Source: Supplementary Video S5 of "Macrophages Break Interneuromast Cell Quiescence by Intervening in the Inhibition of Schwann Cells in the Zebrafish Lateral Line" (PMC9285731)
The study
The authors remove neuromasts (sensory organs of the lateral line) from zebrafish larvae by tail fin amputation or by a drug-based genetic method, and study regeneration and the part played by immune cells.

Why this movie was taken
To follow macrophages after neuromast ablation. Larvae carry mpeg1:mCherry (red, macrophages), FoxD3:GFP (green, Schwann cells), Et(HG7L) (green, lateral line cells; it also marks chevron-shaped muscle segments) and cldnb:NTR-hKikGR (green dots, lateral line cells). NTR makes neuromast cells sensitive to metronidazole (Mtz), given from 3 days post-fertilization for 12 h. Light-sheet imaging covered the trunk around neuromasts L3-L5; z-sections are shown as a maximum projection, cropped. One merged panel. Purple circles mark tracked macrophages and coloured lines their paths; macrophages not contacting the lateral line were left out of tracking. One frame per 5 min; clock (h:min) 00:00 to 06:35. Scale bar 25 µm. The exact start time relative to Mtz washout and the orientation are not stated.

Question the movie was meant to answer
How do individual macrophages move over time, and where are they relative to the lateral line and injured neuromasts?

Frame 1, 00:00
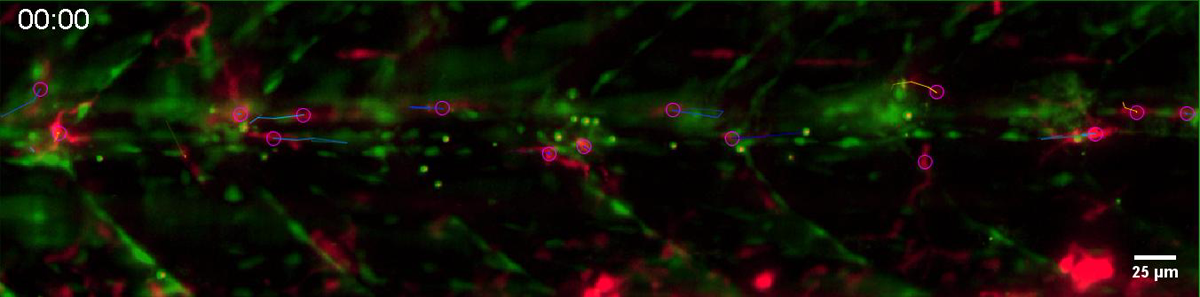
The lateral line runs along the horizontal midline of the larval trunk: neuromasts, rosettes of sensory hair cells wrapped by support cells, are joined by a thin strand of interneuromast cells and served by a nerve with its Schwann cells. In lateral lines generally, support and interneuromast cells can rebuild lost organs, while macrophages patrol the tissue and clear dead cells; even uninjured neuromasts usually have one or two macrophages nearby (PMC7820375). Here nitroreductase in cldnb-expressing cells converts metronidazole into a toxin, so lateral line cells die without a cut through skin or muscle. The movie asks whether macrophages gather at the injuries or travel along the line.

The system already looks injured and occupied. The cldnb reporter appears as small, separate round dots, clustered near mid-trunk and scattered along the midline, which fits rounded, dying cells or their debris better than intact rosettes. Most tracked macrophages lie on or beside this line. Several are stretched along it with mostly lengthwise paths, which must include movement still to come; the nerve, the interneuromast strand or the muscle boundary may guide them. In the close-up, one macrophage overlaps a reporter-positive dot, possibly engulfed debris. However, dots far from any macrophage also shine in the mCherry channel, probably because some Kikume protein has converted to its red form, so double signal is not evidence of uptake. Because untouching macrophages were not tracked, the circles alone cannot demonstrate recruitment.

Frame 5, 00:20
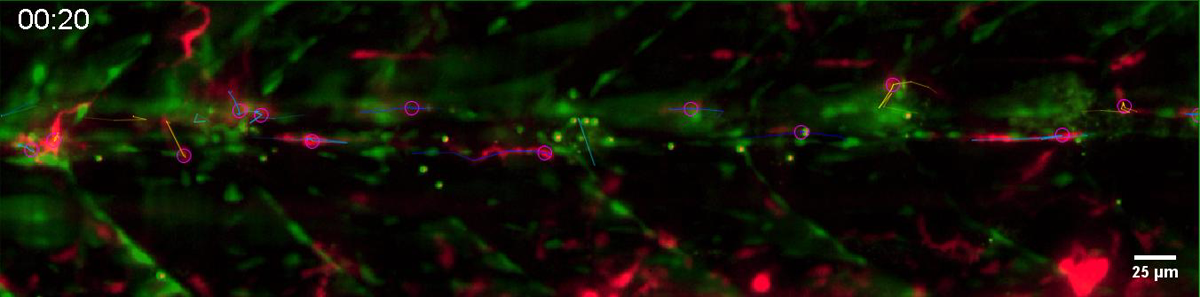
The macrophages are patrolling the lateral line as a shared track, not converging on one injury. One travels about 40 µm along it in the first 15 minutes and then pauses, while two others go out and back, so their motion is lengthwise but has no common direction.

They also change shape quickly. Beside the neuromast region in the close-up, a compact macrophage stretches along the line, reaching some 50 µm within about 10 minutes, while an oblique mpeg1-positive process separates from it; that is either a retracting arm or a second cell that had overlapped it. Such stretching probably reflects actin-driven protrusion in a narrow space along the nerve or muscle boundary. At the mid-trunk dot cluster, one macrophage likewise becomes long and sinuous along the line.

The reporter-positive dot in the close-up stays put as the macrophage extends away, which weakens the earlier suggestion of engulfment: contact so far looks like inspection without removal.

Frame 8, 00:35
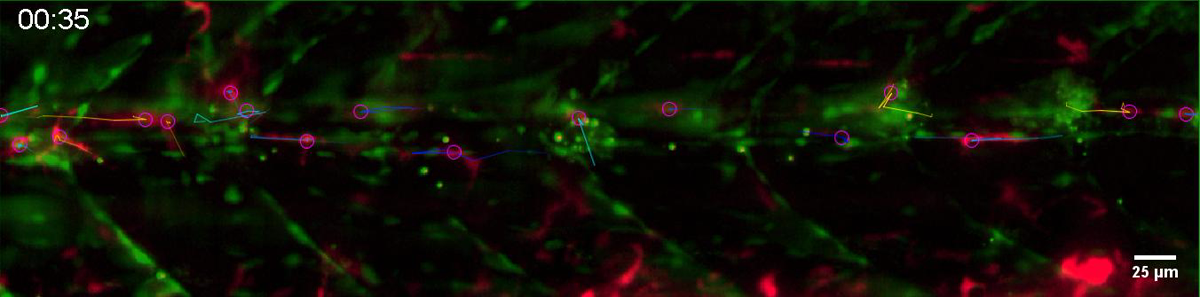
Macrophages keep exchanging places at the injured sites: some leave along the line while at least one enters from the flank. The macrophage stretched beside the neuromast region in the close-up withdraws about 50 µm along the line in 15 minutes, at 3-4 µm/min. The sinuous one at the mid-trunk dot cluster travels a similar distance in the same direction, putting out a side branch as it goes, probably an actin-driven probe.

Into that cluster comes a different macrophage, which appears at its ventral edge and crosses about 30 µm to the line within 5 minutes, if the tracking joins the same cell. Such an entry could reflect attraction to dying cells or chance patrol. It qualifies the earlier picture of purely lengthwise movement.

Another macrophage rests over a reporter-positive dot for about 10 minutes, then moves on some 20 µm, leaving the dot behind. The dot in the close-up also remains, so brief contact again ends without visible clearance.

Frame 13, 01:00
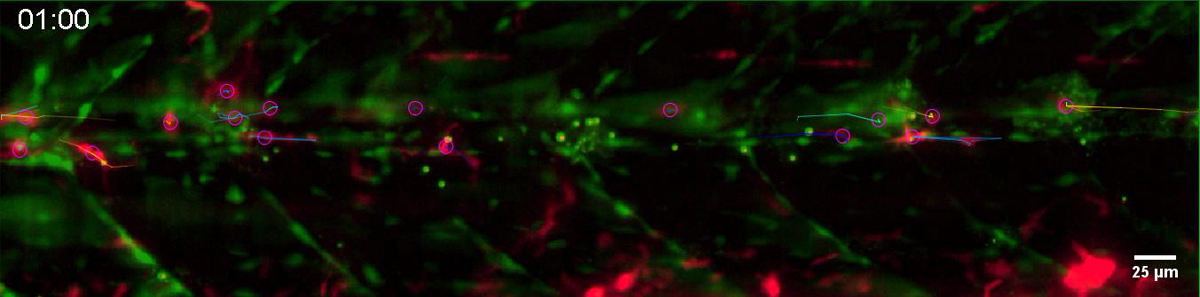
Macrophages alternate between fast travel along the line and slower local searching. In the close-up, one runs about 60 µm along the line in 15 minutes (about 4 µm/min), then slows near other macrophages. Its branched neighbour extends an arm to a reporter-positive dot by 00:40 and sends a thin process beyond it. Between 00:45 and 00:55 its body follows, drawing up beside the dot as the rear releases. Arm first, body second fits actin protrusion and anchoring followed by actomyosin retraction. Debris signals may guide it, but the dot persists, so uptake is unproven.

Occupancy also shifts between sites. The mid-trunk visitor is no longer tracked by 00:45, leaving its dots behind, whereas three tracked macrophages lie around the next bright reporter cluster along the line by 01:00, one now branched there. This is the first hint of local gathering, though passing traffic could also explain it. That cluster sits at the tip of a muscle segment, so part or all of its signal may be labelled muscle instead of an injured neuromast.

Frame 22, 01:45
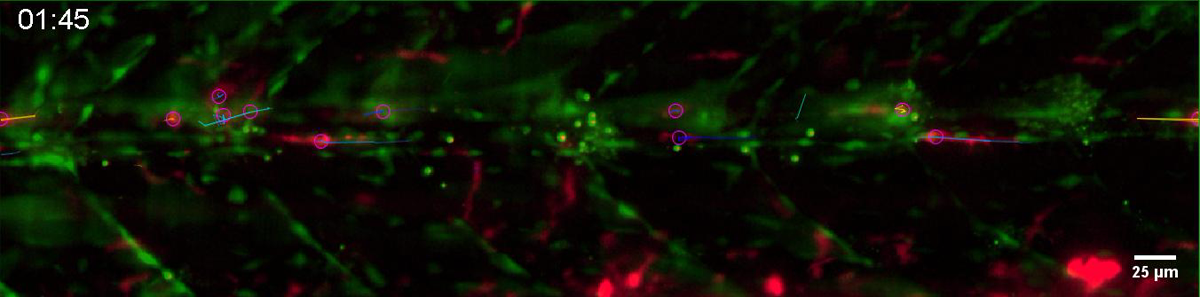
Macrophages both linger and turn over at the injured sites, so occupancy reflects differing residence times more than a steady build-up. The close-up macrophage covers its reporter-positive dot until 01:10, then slides off and travels about 25 µm in 20 minutes; the dot remains, arguing against uptake of that piece. Another, resting at a dot before mid-trunk, heads ventrally from 01:15, showing that cells can leave the line as well as run along it.

The gathering suggested at 01:00 largely disperses: one macrophage departs along the line, a second goes out about 35 µm and returns, and a third moves into the cluster. A neighbour covers nearly 100 µm toward mid-trunk, pausing around 01:20-01:30, while the macrophage at the last neuromast leaves at about 3.5 µm/min. By contrast, three tracked cells stay around one cluster throughout. Local debris or adhesion may hold them there, but the movie cannot distinguish these.

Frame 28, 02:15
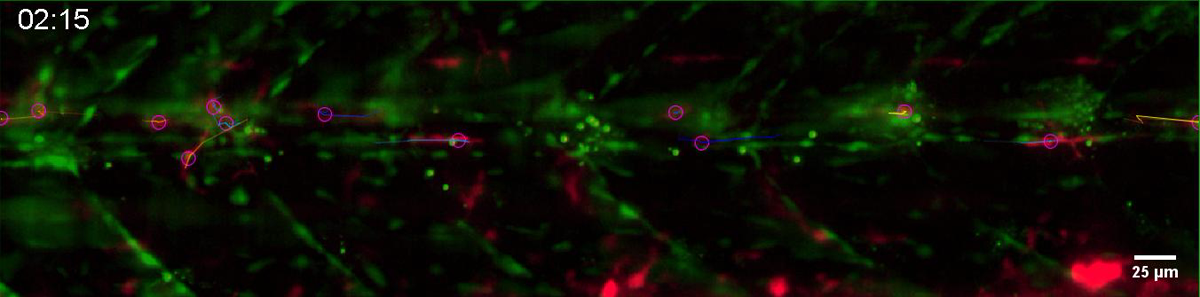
Macrophages travel in bursts and arrive at injured organs front first. The close-up cell advances about 30 µm between 01:45 and 01:50, then mostly creeps, totalling nearly 70 µm in 30 minutes. By 02:00 an mpeg1-positive branched front lies ahead of its body, near a reporter-positive dot beside the last neuromast; the body shortens, then follows, probably through protrusion and anchoring before actomyosin pulls in the rear. The front could instead belong to a second cell.

Another macrophage covers about 80 µm toward mid-trunk in steps separated by pauses, while a neighbour on a parallel path slightly dorsal rests until 02:00, then moves about 35 µm the opposite way. Opposed traffic argues against one dominant attractant along this stretch.

At the cluster that kept three tracked macrophages, one is no longer tracked by 02:05 and another is tracked just ventral to it from 02:10, so even this group turns over. The mid-trunk dots persist without a tracked visitor, whereas one macrophage stays on the neighbouring bright reporter patch, which may be a labelled muscle-segment tip instead of a neuromast.

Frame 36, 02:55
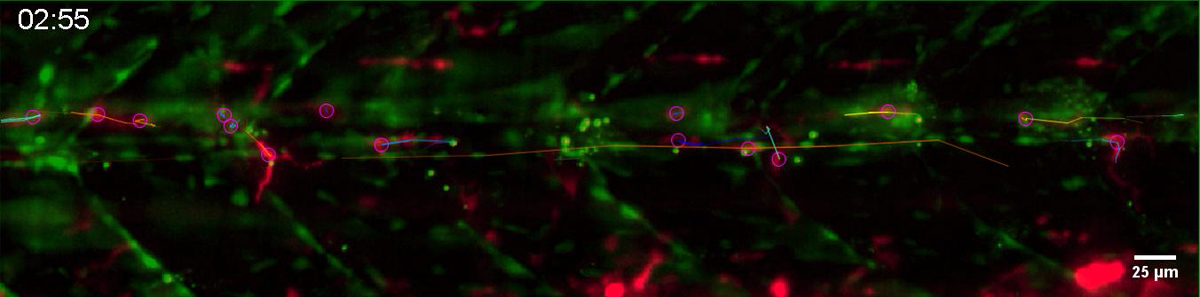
Macrophages choose routes by probing, and arrivals and departures leave the injured sites in continuing turnover. In the close-up, one rests until at least 02:25, then moves about 40 µm to the cluster by 02:35 and sends an arm to a reporter-positive dot; the 02:30 image repeats 02:25, so when it set off is unknown. The arm forks beyond the dot into branches along the line and toward the ventral flank; by 02:55 the ventral branch is thicker, the other thinner, and the body has reached the dot. Competing actin-rich fronts probably sort out this direction. The dot remains after 20 minutes of contact.

At the last neuromast, one macrophage leaves while another arrives from the opposite direction. Between mid-trunk and the last neuromast, a ventral macrophage extends up to the line and is tracked there by 02:55, another flank entry.

One track covers about 250 µm from 02:40 to 02:55, passing the mid-trunk dots without stopping. At 16 µm/min it far outpaces its neighbours. mpeg1 signal lies at each tracked position, which favours a real fast cell, although separate cells spaced along the route could have been joined into one path.

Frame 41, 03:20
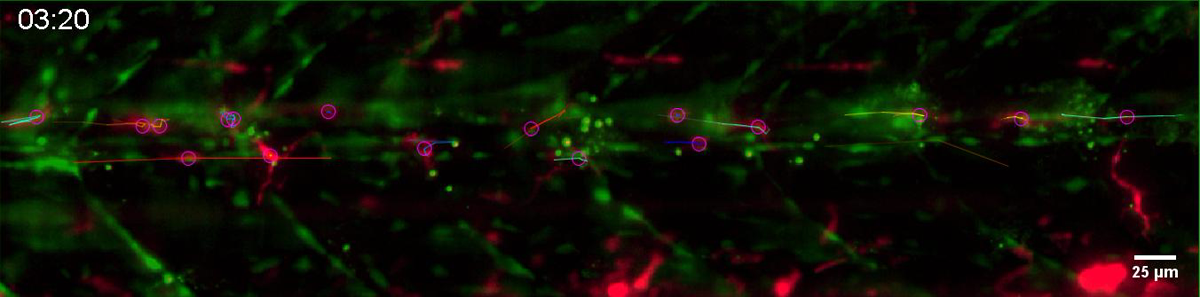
Macrophages leave the line by relocating their bodies along extended processes. In the close-up, the thin ventral process beside the last neuromast thickens by 03:00, and the brightest mpeg1-positive mass lies about 30 µm down it by 03:05; the cell then largely stays put, its upper end thinning but still reaching toward the line. This fits cytoplasm flowing into an established protrusion ahead of slow rear release. A reporter-positive dot beside it persists.

Others replace it: one approaches that neuromast along the line, covering about 30 µm after 03:10. Two macrophages are newly tracked at the mid-trunk dots by 03:20, ending their period without a tracked visitor, while the branched macrophage on the other side of mid-trunk stays in place, its body against its reporter-positive dot, which remains.

The fast traveller covers another 150 µm by 03:10, and a second moves about 70 µm in five minutes on the same ventral path. Repetition makes a single linking error less likely and suggests a shared fast route, perhaps a vessel or tissue boundary, though neither is resolved.

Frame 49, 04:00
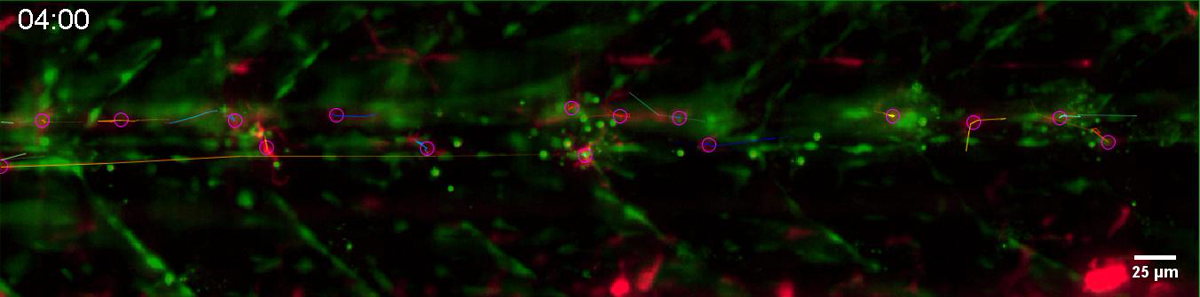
Macrophages now linger at injuries that earlier saw brief visits. At the mid-trunk dots, one stays on the ventral side throughout and a second settles dorsally. A third comes along the line, covering about 75 µm between 03:35 and 03:50 to cross the organ, and stops just beyond the dots. A fourth approaches from the opposite side but turns off dorsally by 03:50 and is no longer tracked. By 04:00 branched mpeg1-positive processes reach among the dots. Debris cues may hold the three that stay, but the dots persist, so this is contact and not shown clearance. Another reaches the last neuromast by 03:35 and stays.

In the close-up, two neighbours separate: one runs about 50 µm along the line between 03:25 and 03:45, then stops; the other waits until 03:40 before moving nearly 30 µm the same way. This may reflect a shared track or cue.

The macrophage ventral to the last neuromast shortens by 03:35 and loses its upper extension, supporting delayed rear release. On the other side of mid-trunk, another shows a thin ventral process at 03:35-03:45 that is gone by 03:55, probably abandoned probing. The second fast traveller covers a further 85 µm by 03:25, then is no longer tracked.

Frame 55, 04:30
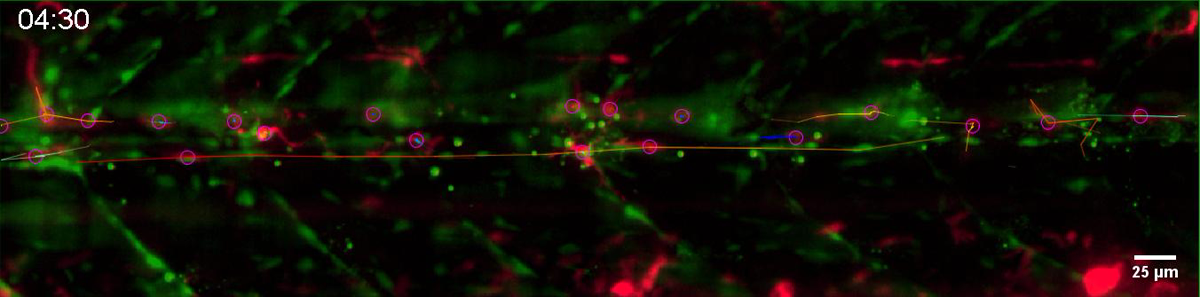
Macrophages now divide between cells held at injuries and cells running past them. In the close-up, the macrophage on the injured neuromast repolarises without leaving. A side arm grows lengthwise from 04:05 while the ventral process thins and is gone by 04:25, and the ventral end of the body then draws up, leaving a compact body over the reporter-positive cells and a sinuous arm over 30 µm long. Actin-driven growth of one front, with actomyosin retraction of its rival, probably explains the switch. The overlap could be uptake, but the nearest ventral dot persists.

Three tracked macrophages also stay around the mid-trunk dots throughout, strengthening the case for local retention there.

Meanwhile, one macrophage covers about 380 µm along the ventral path, at a nearly steady 12-13 µm/min, passing that cluster without stopping; another follows, moving about 65 µm after 04:25. Elongated mpeg1 signal under the first track at 04:10-04:15 favours a real cell on a shared fast route over linking errors.

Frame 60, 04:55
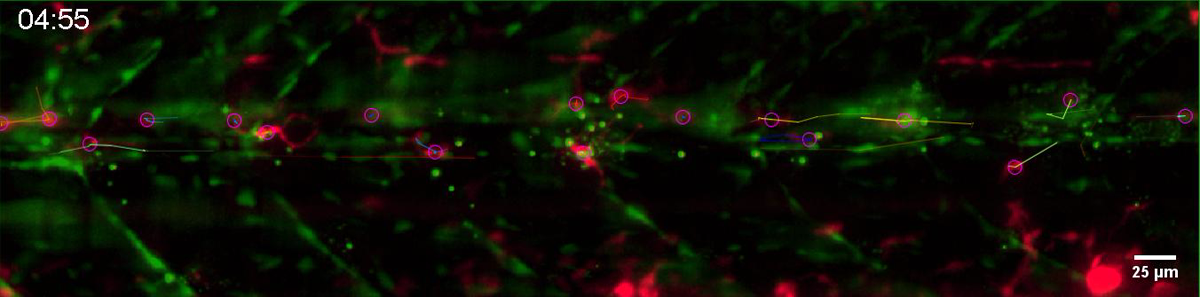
Macrophages keep replacing one another at the last neuromast, and the exchange reaches into the ventral flank. One on the neuromast shifts about 30 µm along the line by 04:35, drops to the ventral edge by 04:45 and is then no longer tracked. From 04:50, faint mpeg1-positive bodies lie in the flank below, and by 04:55 a brighter, branched signal sits farther ventrally. This could be the departing cell or untracked flank macrophages. Another macrophage is tracked just ventral to the neuromast from 04:50, and one on its dorsal side by 04:55.

Retention continues at the mid-trunk dots, where macrophages stay throughout. In the neighbouring cluster, a branched macrophage keeps its body in place while its thin process curls into a loop by 04:50, probably local probing.

The two fast travellers move the same way, toward the last neuromast, covering about 170 µm each at roughly 12 and 8-9 µm/min before tracking ends. Their shared direction supports a common route, whereas slower cells between mid-trunk and the last neuromast head the opposite way.

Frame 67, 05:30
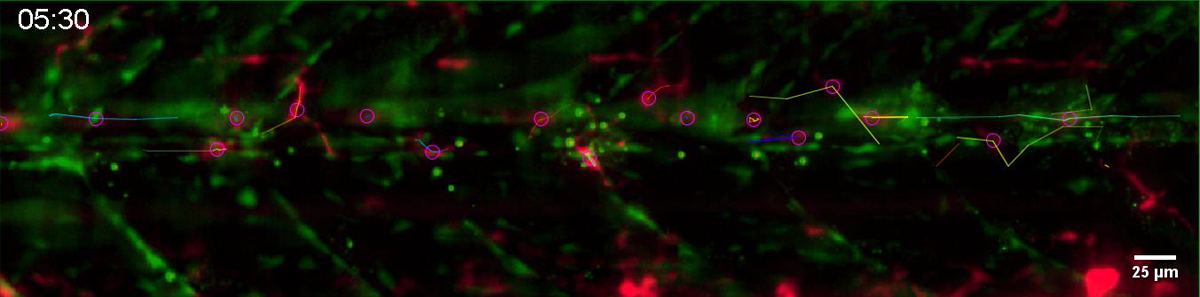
Macrophages move in both directions between the flank and the lateral line, and the steadier residents now shift too. The macrophage ventral to the last neuromast reaches the line by 05:00, stretches along it, runs nearly 50 µm in the next 5 minutes and is then no longer tracked. In the flank below, an mpeg1-positive process about 40 µm long spans from a very bright mass to a reporter-positive dot by 05:10. Its upper end thickens as the lower connection disappears, and by 05:30 it reaches dorsally: probably protrusion, rear release, then re-probing, though it could include two overlapping cells. The neuromast's own occupant goes dorsally and drops from tracking, while another arrives along the line at 4-5 µm/min after 05:15.

Beside the last neuromast, a finely speckled, reporter-positive oval about 30 µm long is brightening along the line. It could be lateral line cells reassembling or arriving, such as the second migrating primordium, or skin cells that share the label; the movie cannot tell which.

At mid-trunk, the two dorsal macrophages move apart, each by about 20 µm, while the ventral one stays, so retention there is selective or temporary. The long-resident branched macrophage in the neighbouring cluster loses its loop, extends new arms by 05:20, then shifts its body about 20 µm. The mid-trunk dots persist.

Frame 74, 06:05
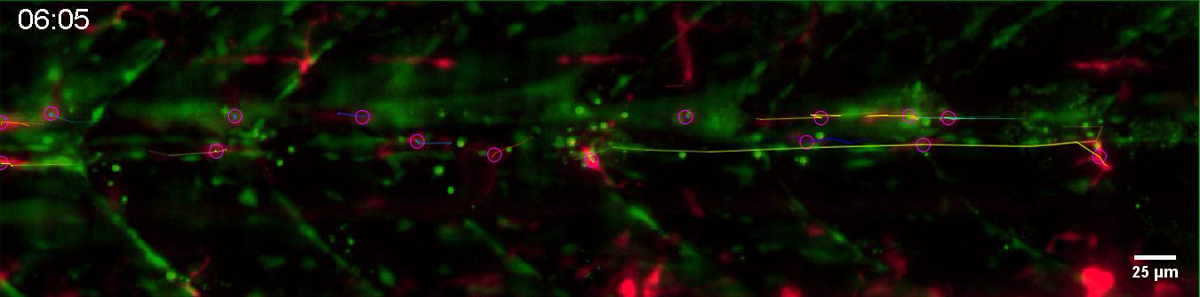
The flank macrophage now completes an entry to the last neuromast, front first. Its dorsal process forks by 05:40. Its mpeg1-positive body then gathers about 30 µm closer by 05:50, the rear shortens, and by 06:05 it reaches a reporter-positive dot on the organ's ventral edge. This supports one cell re-probing, with likely actin-led protrusion and rear contraction. Their overlap could be early uptake, but the debris it left in the flank remains.

Another macrophage visits the same edge around 05:50-05:55, then goes about 100 µm toward mid-trunk in 10 minutes. It uses the fast ventral path against earlier traffic, so that route is two-way and unlikely to follow a single attractant. The neuromast's former occupant also leaves, more slowly.

Retention weakens elsewhere: at mid-trunk one macrophage slips away ventrally and another exits dorsally, while the ventral resident stays. The long-resident branched macrophage draws dorsally off the line and is no longer tracked.

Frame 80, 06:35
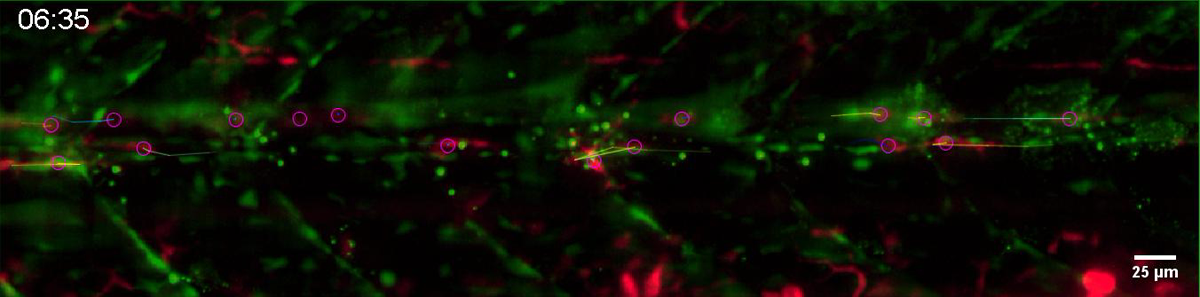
Macrophages exchange places at the last neuromast once more, on parallel tracks. The cell that had entered from the flank turns onto the line: by 06:10 its mpeg1-positive front is stretched along it while the rear still trails past the ventral reporter-positive dot, and by 06:15 the rear has released. The elongated cell then travels on, about 100 µm toward mid-trunk by 06:30, probably through adhesion release and actomyosin contraction. The dot stays, weakening my earlier suggestion of uptake. Meanwhile another macrophage approaches dorsally, covering about 70 µm in 25 minutes to reach the organ.

The fast traveller slows from 11-15 µm/min to 4-8 µm/min as it nears the mid-trunk dots, possibly through local cues or crowding. Its track then becomes hard to separate from the resident's, although a branched mpeg1-positive body remains there, over the brightest dots.

The reporter pattern is not static. The speckled oval beside the last neuromast is now about twice as bright as near 04:00, and the dots around that organ have roughly doubled since the start. These could be newly rounded or displaced cells, or cells regaining label.

Across the movie, macrophages use the line as a two-way route, with selective, temporary stays at injuries. The closely followed dots persist, so neither clearance nor regeneration is demonstrated.

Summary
The lateral line is a chain of neuromasts joined by interneuromast cells and a Schwann-cell-lined nerve. Its cldnb-expressing cells were made drug-sensitive, and at 00:00 the reporter already appears as scattered round dots, probably dying cells or debris. Macrophages already occupy this line.

They patrol it in both directions, in bursts of a few µm/min separated by pauses and probing. Some enter from or leave for the flank (00:35, 02:15, 05:00-06:05). Cells often send a front ahead, move the body into it and then release the rear, probably through actin protrusion and actomyosin contraction.

Residence varies. Visits early on were often brief. The mid-trunk dots lacked a tracked visitor for long stretches, then held several macrophages from about 03:20 to 05:30, before two left and a ventral one stayed to the end. The last neuromast exchanged occupants repeatedly. From 02:40, some tracks moved at 8-16 µm/min along a ventral path. Dots followed closely outlasted contact, while more dots and a speckled reporter-positive oval appeared at the last neuromast. Neither clearance nor regeneration is shown.

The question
The movie answers this partly. Individual macrophages move mainly lengthwise, both ways, beside the lateral line, with pauses at injured neuromasts and reporter-positive dots. They do not converge on one site: roughly 15-17 are tracked at 00:00, 01:00, 03:20, 04:55 and 06:35, while occupants change. Local retention is clearest at mid-trunk (03:20, 04:55), and turnover at the last neuromast (04:55-06:35).

Recruitment cannot be judged, because macrophages not touching the line were excluded, the start relative to drug washout is unknown and there is no uninjured control here. In other work, uninjured neuromasts already have one or two macrophages nearby, and drug injury to hair cells increased contact and debris uptake but not local macrophage number (PMC7820375). Projection also leaves true contact and engulfment uncertain, and some bright patches on the line may be labelled muscle.

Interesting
First, fast tracks (8-16 µm/min) share a ventral path and mostly pass injuries without stopping; one later runs the opposite way. mpeg1 signal lies along them, so this could be a vessel or tissue-boundary route. Confidence is moderate, as separate cells could still have been joined into one track. Faster volumetric imaging with a vessel reporter and sparsely photoconverted macrophages would test it.

Second, reporter-positive dots persist after repeated contact, in one case about 90 minutes (02:35-04:05). Macrophages may inspect living cells, or clear debris slowly. Dots away from macrophages also show mCherry-channel signal, so overlap does not prove uptake. Persistence is fairly certain for the dots followed closely; the cause is not. A death marker such as annexin V, with a phagosome reporter and single-plane imaging, would separate these.

Third, one mid-trunk macrophage stays for over three hours after earlier neglect, and two others for about two, which could mean a delayed local cue or chance. Confidence is low, from one site. Residence times should be compared across many ablated and untreated neuromasts, with candidate damage signals blocked.

Fourth, the oval beside the last neuromast brightens steadily through the second half. It may be reassembling or arriving lateral line cells, or skin; its brightening is clear, its identity is not. A longer recording with a neuromast-specific marker would decide.

